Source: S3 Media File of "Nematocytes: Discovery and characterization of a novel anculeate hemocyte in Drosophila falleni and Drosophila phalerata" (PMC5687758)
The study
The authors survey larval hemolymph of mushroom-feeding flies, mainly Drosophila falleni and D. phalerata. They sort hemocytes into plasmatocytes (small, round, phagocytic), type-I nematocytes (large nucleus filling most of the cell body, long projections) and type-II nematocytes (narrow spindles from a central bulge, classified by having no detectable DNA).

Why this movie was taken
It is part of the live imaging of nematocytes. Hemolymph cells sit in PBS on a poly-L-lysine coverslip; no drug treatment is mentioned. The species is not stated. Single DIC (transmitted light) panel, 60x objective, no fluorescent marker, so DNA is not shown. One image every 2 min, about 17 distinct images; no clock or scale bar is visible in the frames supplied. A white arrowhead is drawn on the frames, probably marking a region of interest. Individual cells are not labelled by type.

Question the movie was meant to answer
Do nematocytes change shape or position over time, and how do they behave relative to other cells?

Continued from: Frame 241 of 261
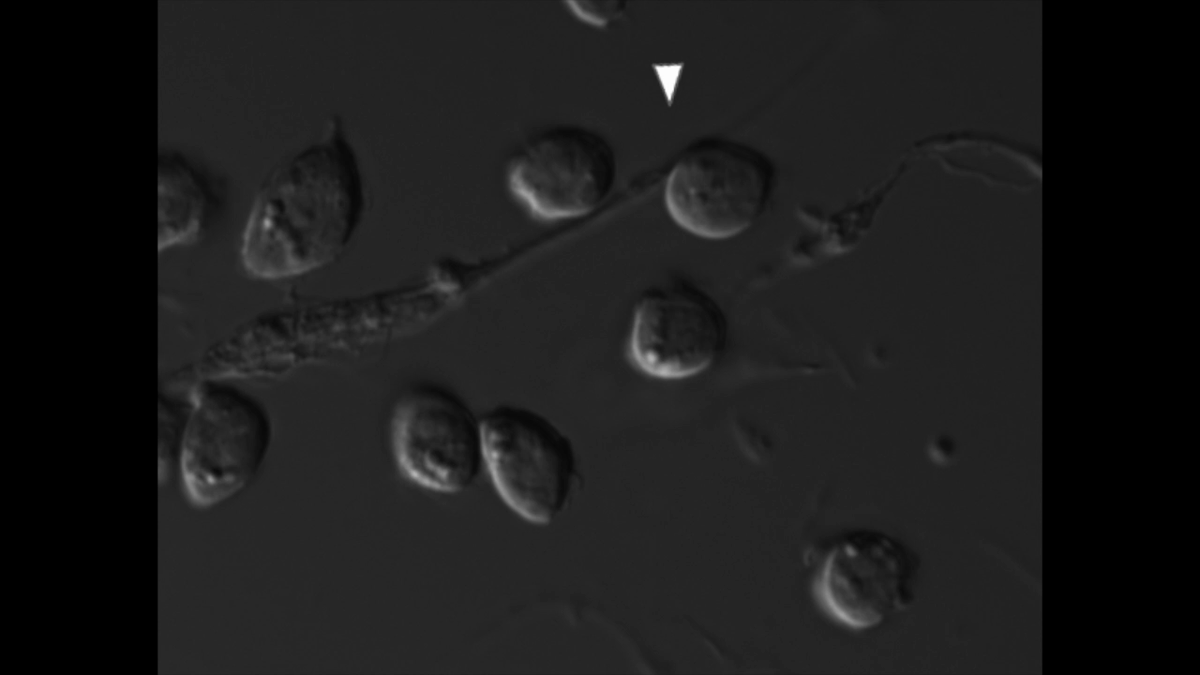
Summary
Hemocytes on this coating showed two behaviours: cell bodies stayed largely anchored and remodelled their edges, while slender nematocyte-like cells bent, folded, shifted and met other cells. The movie holds nine distinct images, each repeated for 29 frames; at the stated 2 min interval it covers 16 min. At 0 min, lemon-shaped cells, a smooth round cell (probably a plasmatocyte) and separate spindles were present. By 4 min a thread reached the vacuolated cell's tip and another round cell had settled. At 6 min the thread also lay beside the smooth round cell. By 8 min the lower thread formed an arch, and by 10 min the granular cell had pulled in its tip and bore a ruffled edge. At 14 min a thick granular cable ran past the smooth round cell, while several lemon-shaped cells had rounded. At 16 min the cable's bulk lay farther back, leaving a straight strand past both cells, on nearly the same path the arrowhead thread had held from 8 to 12 min. Actin and adhesion probably drive the edge remodelling; drift, sliding and active contractility remain possible for the threads.

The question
Partly answered. Nematocyte-like cells clearly change shape and position: the lower spindle rearranges (frames 1, 59, 151), rough material gathers along the arrowhead thread and then draws back (175, 204, 241), and the thread beyond the vacuolated cell gains loops, a forked end and a wedge (151, 204, 241). Toward other cells, they touch or overlap neighbours, some briefly, while the arrowhead thread stays near two cells from frame 88 onward. They also come to lie along one another. The movie does not show adhesion, signalling, fusion or a consistent response by neighbouring cell bodies. Nor does it establish active motility, or type-II identity, because DNA is unlabelled and cells drift in and out of focus.

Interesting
1. Granular bulk advances along the arrowhead thread by nearly two round-cell diameters in one 2 min step, then falls back by about one in the next (frames 175, 204, 241). The straight thread keeps its line, so one nematocyte probably slides along another, though contraction or cytoplasmic transport within one cell could contribute. The relocation is clear; its cause is uncertain. In another recording from this study, separate spindles also line up into one long strand. Membrane dyes in two colours on separately labelled cells, with faster 3D imaging, would separate these, and actin or myosin inhibitors would test contraction.

2. Lemon-shaped cells become rounder even without clear thread contact (frames 1, 204, 241). The granular cell goes from about 2.1 times longer than wide at 4 min to 1.2 at 10 min, before the cable forms, and its footprint then shrinks further, to roughly a quarter below its 4 min area by 16 min. They may be losing adhesion or polarity, perhaps because PBS lacks hemolymph ions and proteins, or recovering from bleeding stress. Some tapered cells also round in the study's two other recordings. I am fairly sure of the rounding, unsure of the cause. Comparing PBS with insect medium, using viability and actin dyes, would help.

3. The smooth round cell's edge becomes scalloped late, beside the strand (frames 204, 241). Contact might trigger remodelling, but edge changes elsewhere make spontaneous ruffling equally plausible. My confidence in a link is low. Bringing threads or inert fibres to round cells by micropipette, with untouched controls, would test it.

